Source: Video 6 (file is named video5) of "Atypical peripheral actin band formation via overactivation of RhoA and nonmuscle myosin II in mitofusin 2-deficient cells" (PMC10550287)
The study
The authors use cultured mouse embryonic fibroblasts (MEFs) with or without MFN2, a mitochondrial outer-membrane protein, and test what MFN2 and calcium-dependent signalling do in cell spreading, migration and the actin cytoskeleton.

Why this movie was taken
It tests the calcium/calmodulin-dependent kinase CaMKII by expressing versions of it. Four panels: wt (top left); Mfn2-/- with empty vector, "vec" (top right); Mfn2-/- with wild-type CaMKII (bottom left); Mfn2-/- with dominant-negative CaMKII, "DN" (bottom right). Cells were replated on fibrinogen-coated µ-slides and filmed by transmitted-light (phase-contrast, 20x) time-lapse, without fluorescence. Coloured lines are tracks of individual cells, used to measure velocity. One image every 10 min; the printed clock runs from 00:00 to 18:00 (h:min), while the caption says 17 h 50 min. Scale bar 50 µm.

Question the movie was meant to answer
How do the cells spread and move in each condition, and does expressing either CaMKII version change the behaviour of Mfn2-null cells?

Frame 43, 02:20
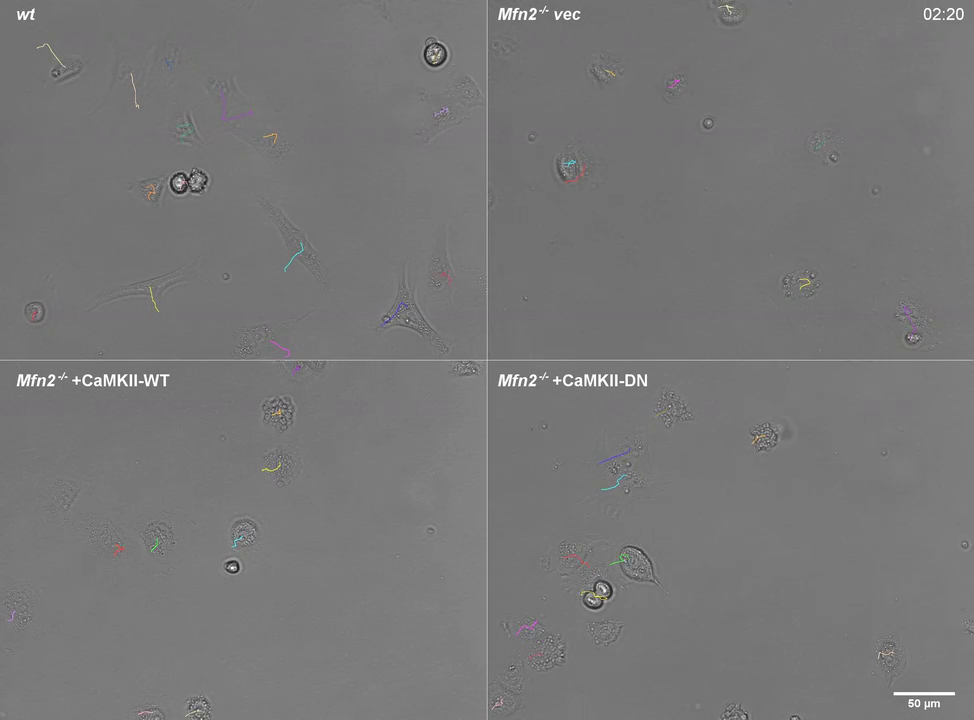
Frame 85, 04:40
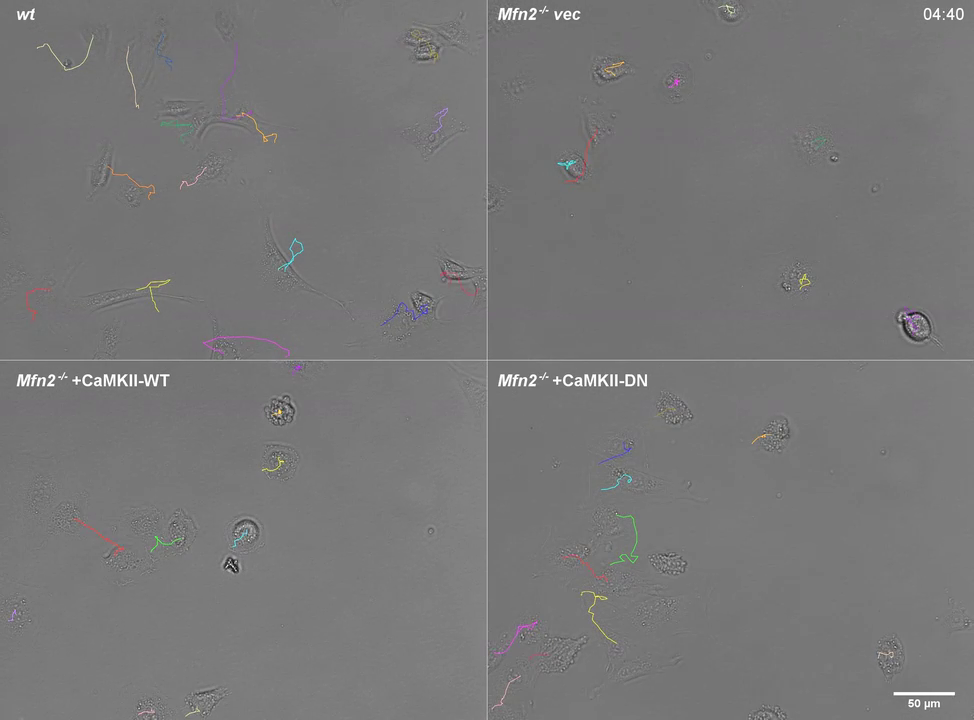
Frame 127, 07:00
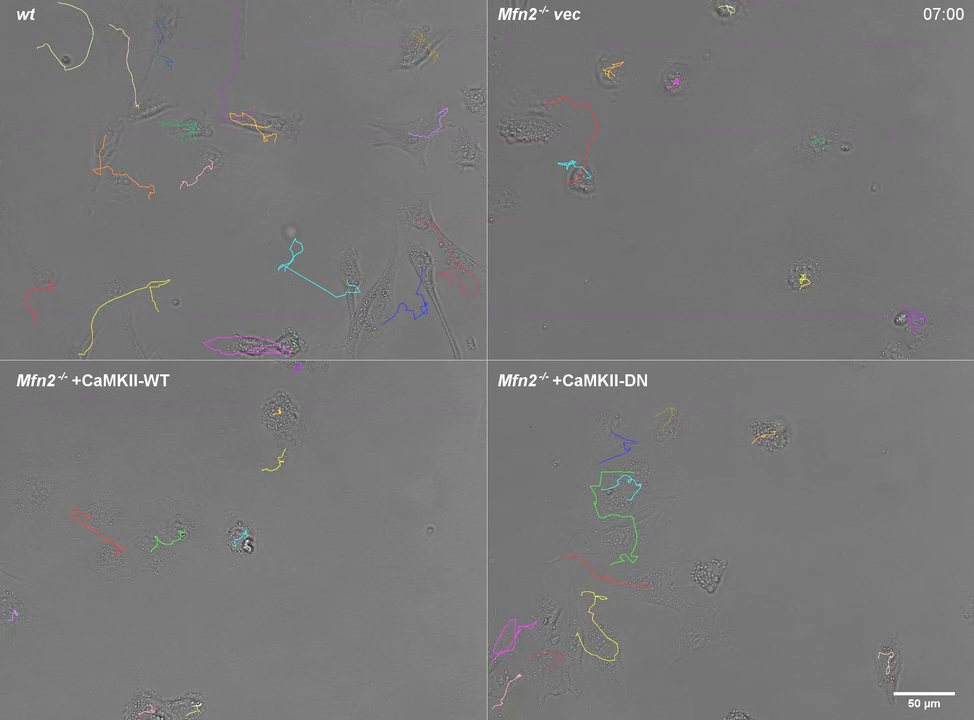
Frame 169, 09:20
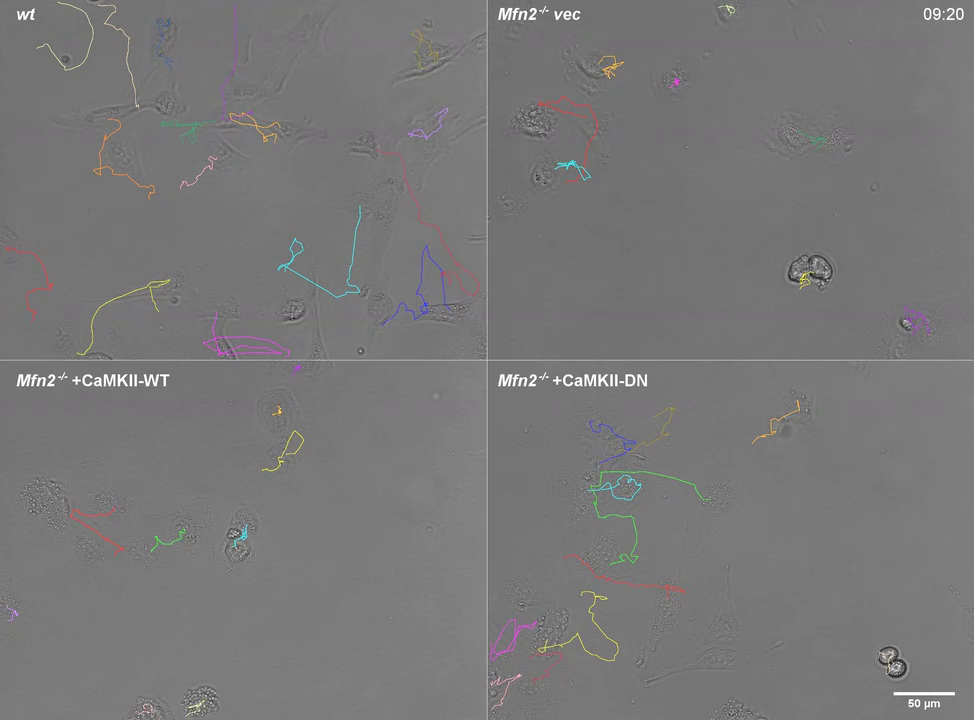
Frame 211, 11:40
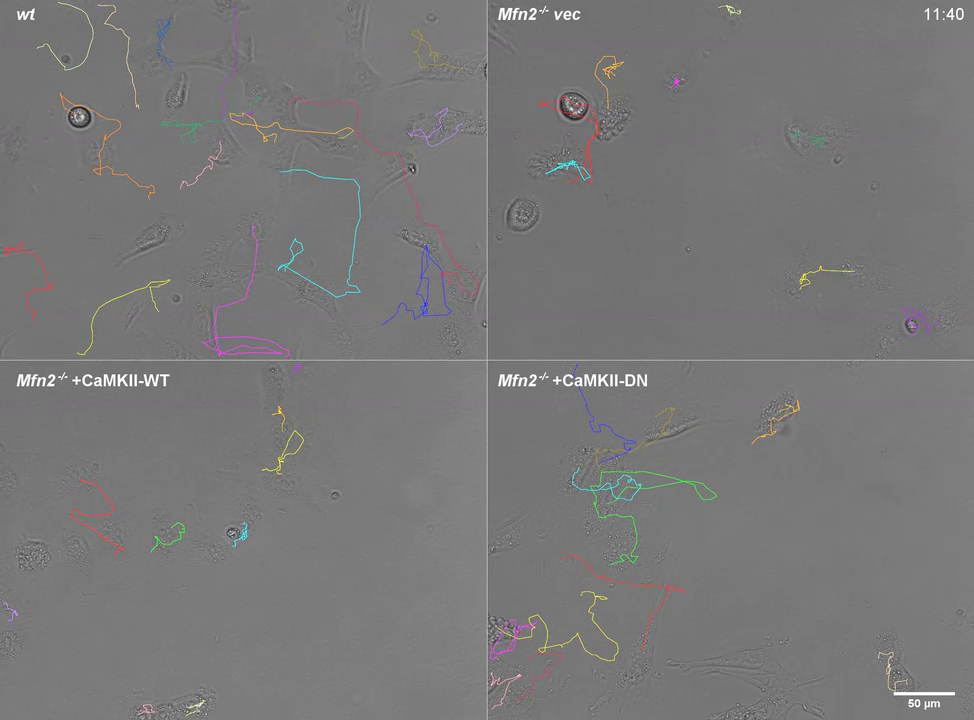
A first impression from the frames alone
Neighbouring, possibly sister, cells divide together about 12-13 h after an earlier division at the same site. Frames show one wt doublet at 02:20 and two touching doublets at almost the same site at 15:20. In the CaMKII-WT panel, two neighbours cleave together at 04:00 and two adjacent doublets appear at 15:50. Sister cells often inherit similar cell-cycle timing (established knowledge). Inference: these are second-generation sister divisions, which would put cycle length near 12-13 h with or without MFN2 and argue that the null migration deficit is not a proliferation or general-health defect. Alternatives are unrelated neighbours, or synchrony imposed by replating. Lineage was not followed continuously in these sheets.

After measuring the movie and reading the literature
Some sister cells divided again together, not all
In two of three families that could be followed, sister cells entered their next division within 10 minutes of each other about 12-13 hours after birth, but the wild-type pair named in the finding did not descend from the earlier division at that spot.

When a cell divides, its daughters often divide again at similar times. The first reader saw doublets appear twice at nearly the same place in two panels and inferred sister divisions about 12-13 h after birth, with similar cycle length with or without MFN2.

What failed comes first. In wild type, the doublets are real, but the tracked daughter from 02:20 sits undivided just above while two doublets form at 15:10 and 15:20. The dividing cells migrated in from below after about 11:00. They divided within a burst, 14 of 25 wild-type divisions coming after 13:20, and shuffling division times among positions gives as many close, simultaneous pairs in 32% of trials. No complete wild-type cycle could be traced, so the claim of equal cycle length, and its use to exclude a proliferation or health defect, is untested.

In the Mfn2-null panel with wild-type CaMKII, two neighbours divide at 04:00. The left mother's daughters both cleave at 15:50, 11 h 50 min later; the right mother's daughters, born at the same minute, stay flat until 18:00. Two cells pass closely at about 05:20, but a separate texture tracker gives the same identities. I put true sisterhood at about 80%. The matching shuffle test gives P=0.025, uncorrected for four panels, and one of its two pairs is the mothers themselves.

I then looked for other families. In video 2, Mfn2-null cells with MFN2 restored, a cell divides at 04:30 in a sparse area and both daughters round up at 17:50, 13 h 20 min later; the film ends before they cleave. In video 4, Mfn2-null with vector, one daughter of a 03:40 division cleaves at 14:50 and its sister does not join it; any later division is at least 1 h 50 min behind. So sisters entered mitosis within 10 min in 2 of 3 families. Video 4 also shows two neighbouring pairs dividing together that are not traceable to a shared in-film division, so closeness alone does not show sisterhood.

Shared timing is seen; its mechanism is not tested, and the sample covers one family per condition. The source paper does not mention division and plots only velocity for this experiment. Similar sister cycle lengths are already stated to hold across many cell types, and gut organoid sisters jointly continue or stop dividing. Whether Mfn2-null fibroblasts grow faster or slower than wild type has been measured and depends on serum. This is an ordinary case of a known pattern; the wild-type half was a coincidence of position.

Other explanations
1. Division burst or partial synchrony after replating, so neighbours coincide. For: wt shuffling P=0.32; video 4 wt pair at 14:00/14:20 were already separate cells at 01:40; video 4 vec pair at 14:40/14:50 includes a cell already separate when the other was born. Against: B1/B2 undivided, and the +MFN2 pair is in a sparse field. Preferred for wt (about 70%); about 15% for (a).
2. A2/B2 identity swap, making the CaMKII-WT dividers non-sisters born at the same minute. Against: both visible through the pass, tracker agrees. About 20%.
3. A local cue or contact triggers joint mitosis. The CaMKII-WT mothers at 04:00 were also neighbours and synchronous. Untested; the +MFN2 sisters were about 100 px apart, which speaks against contact. About 5%.
4. Artefact of frames or tracks: excluded for the divisions, but the printed tracks do swap cells.

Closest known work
Nearest: PMC7018508 (opened): lineage trees of human cancer cells and mouse ES cells; states that similar cycle length in sisters is found across many cell types and that cousins correlate. Same phenomenon; it has many trees, here three families. What is left as new: only the cell line.
PMC9708068 (opened at the abstract): gut organoid sisters jointly stop or continue proliferating, like A1/A2 versus B1/B2; different tissue.
PMC4521854 (opened): doubling of Mfn2-null versus wt MEFs; null faster in FBS, slower in BCS. Bears directly on the equal-cycle-length claim.
PMC6303304, PMC12271079 (search hits only): not opened.

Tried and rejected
Wt 15:20 pair back to 02:20: rejected. To the 04:10 bottom-edge division: possible, but one lineage is lost. CaMKII-WT 09:10 doublet as parent of the 15:50 pair: rejected. Video 4 co-dividing neighbours as sisters: not supported. Video 4 vec family born 03:20: no second division of the followed daughter seen; other near the edge, so not counted. Video 2 family born 06:30: undivided at the end, only 11.5 h, uninformative. Tests still missing: a full sister and non-sister comparison in every genotype, and any complete wt cycle; so cycle length cannot be compared between wt and null.

